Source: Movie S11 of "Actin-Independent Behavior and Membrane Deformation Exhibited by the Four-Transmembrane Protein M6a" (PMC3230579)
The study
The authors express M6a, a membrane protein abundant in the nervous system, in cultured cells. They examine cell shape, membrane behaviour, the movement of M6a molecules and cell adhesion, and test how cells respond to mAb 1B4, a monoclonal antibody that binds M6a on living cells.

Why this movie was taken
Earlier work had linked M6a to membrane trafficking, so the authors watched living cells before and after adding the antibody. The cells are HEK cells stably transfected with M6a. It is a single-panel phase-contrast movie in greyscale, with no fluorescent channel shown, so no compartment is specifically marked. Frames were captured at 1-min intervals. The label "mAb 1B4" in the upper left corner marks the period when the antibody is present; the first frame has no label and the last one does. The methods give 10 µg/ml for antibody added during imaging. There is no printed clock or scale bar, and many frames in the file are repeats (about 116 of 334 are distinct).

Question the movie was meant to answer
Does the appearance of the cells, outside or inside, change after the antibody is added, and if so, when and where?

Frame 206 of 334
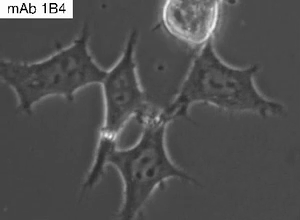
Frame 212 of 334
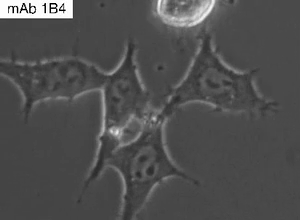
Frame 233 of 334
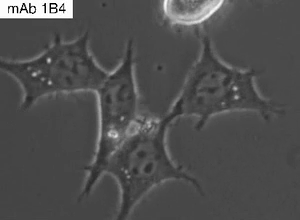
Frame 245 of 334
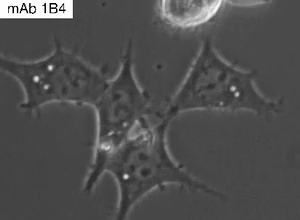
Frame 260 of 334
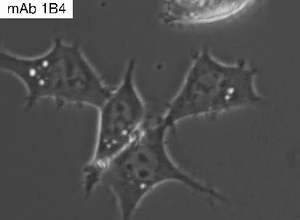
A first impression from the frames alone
Phase-bright vesicle-like bodies appear after mAb 1B4, following a lag, in all four cells at nearly the same time. Seen: no spread cell holds a crowd of bright bodies in any unlabelled frame (1-171), and the first labelled frames (176-200) show at most a doubtful spot. Fine bright granules become distinct around frame 212, discrete bodies are obvious at 227-233, and all four cells hold them by 260. Known: low-refractive-index, fluid-filled compartments can look bright in phase contrast, and bivalent antibodies can cross-link membrane proteins and drive uptake. Inference: M6a cross-linking triggers macropinocytosis or endosome swelling. The lag of roughly 12 nominal minutes fits several uptake and fusion steps better than instant osmotic swelling, although the length of the gap at addition is unknown.

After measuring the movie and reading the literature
Antibody makes bright compartments grow inside cells
About ten minutes into the labelled antibody period, small bright bodies start to appear in all four filmed cells and grow, apparently merging in two of them; the authors had already reported this and identified the bodies as enlarged early endosomes.

What this movie cannot show comes first: it has no control antibody, Fab, mock addition, M6a-negative cell or fluid marker, so neither cause nor uptake route can be tested here. The observation itself is real. Bright bodies appear in 4 of 4 spread cells, in one movie, after antibody; measurement supports 3 of the 4, and the centre cell, covered by debris, rests on eye alone.

In 57 unlabelled images a strict detector fires in 3, 1 and 1 images for the left, right and lower cells, and in none of the first ten labelled images. From frame 233 on it fires in 33, 22 and 32 of 34. Spots lasting three or more images go from none to 10, 2 and 4. Looser thresholds give many false hits before antibody, so the result depends on brightness and persistence. First granules come about 10-12 labelled minutes in, clear bodies at 13-14 minutes in three cells and several minutes later in the centre cell. The true lag is unknown, because time is lost at the splice. Focus or contrast changes there too, but the bodies arise well after it.

The bodies then brighten and widen. Small bodies are replaced by one large one in the lower cell (frames 233-236) and the centre cell (260-278). This looks like merging in 2 of 4 cells. In the right cell two neighbours grew yet stayed apart for about 19 minutes, brightness was not conserved in the lower-cell event, and left-cell bodies dim late.

The first reader's 'endosome swelling' agrees with the paper, which cites this movie for rapid enlargement of compartments, calls them early endosomes holding antibody-bound M6a, and proposes their accumulation and fusion. Figure 8A shows rings positive for M6a, EEA-1 and 1B4, though at two hours and in other cells. The 'macropinocytosis' half is untested: 1B4 provokes ruffling in COS cells and cross-linked HER2 and APP enter that way or similarly, but M6a uptake with another antibody is reported as clathrin-mediated. A cross-linking requirement is likewise inferred.

No other movie is a repeat or control; the M6a ring in Movie S7 was already there, blurred, before antibody.

Verdict: sound, but already reported and explained by the source. Only timing, order between cells and two probable merging events are added, so interest is low.

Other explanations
1. Macropinocytosis as entry route (about 30%; compatible with the best explanation). For: 1B4 triggers PIP3-rich ruffling in COS cells (Fig. 4); cross-linked HER2 and APP enter by macropinocytosis or a similar route. Against: no cup closure or large newborn vesicle at the edge is seen; bodies are first seen small, in the cytoplasm; M6a uptake reported as clathrin-mediated. Needs a fluid tracer and inhibitors; not available.
2. Swelling from the addition itself, by osmotic or buffer effects (about 8%). For: no mock control. Against: ten body-free images after addition, and 1B4 and M6a in the stained compartments (Fig. 8A).
3. Focus or contrast change at the splice (under 2%). A change is present, but bodies arise about 10 min later in a continuous run.
4. Engulfed debris (under 5% for left, right and lower; may contribute in the centre cell, where bright debris joins its cluster at 290-332).
5. Lipid droplets or dying-cell vacuoles (about 3%). Cells stay spread and motile; Fig. 8A shows ring-like compartments.

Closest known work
Nearest: PMC3230579 (source; passages and Figs 4 and 8 opened). Same finding, same movie. Left as new: only the lag, the order between cells, counts, and merging seen in 2 of 4 cells.
PMC5611492 (opened, passages): anti-M6a antibody uptake into Rab5/EEA1, then Rab11 or Rab7/LAMP-1 endosomes; cites the 1B4 result. Differs: another antibody, fixed times, no enlargement in passages read.
PMC9974993 (opened, passages): cross-linking HER2 antibodies drive macropinocytosis-like uptake with visible lumina from 7.5 min and dextran co-uptake. Similar logic and time scale; other protein and cells.
PMC4501290 (opened, passages) and PMC11710239 (opened, abstract): APP cross-linking and macropinocytosis; cargo goes to lysosomes, bypassing early endosomes.
PMC4329815 (opened, passages): phase-lucent vacuoles from coalescing macropinosomes 13-80 min after the drug MIPP. Similar look; other trigger, Rab7/LAMP1-positive.

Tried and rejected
The first spot detector missed wide bodies and fired on halos and nuclear texture; replaced by the island detector and a persistence test. That still misses bodies that touch or lie near a halo (left 284 and lower 233 in a check, visible), so counts are lower bounds and onsets are by eye. Brightness conservation at merging failed. Merging in every cell was considered and narrowed to 2 of 4 after the right cell was checked. The S7 ring was rejected as a repeat. Estimating the time hidden by the splice from image change (6.95, against 6.25 at 10 min and 7.05 at 20 min) was abandoned because focus changes there too.

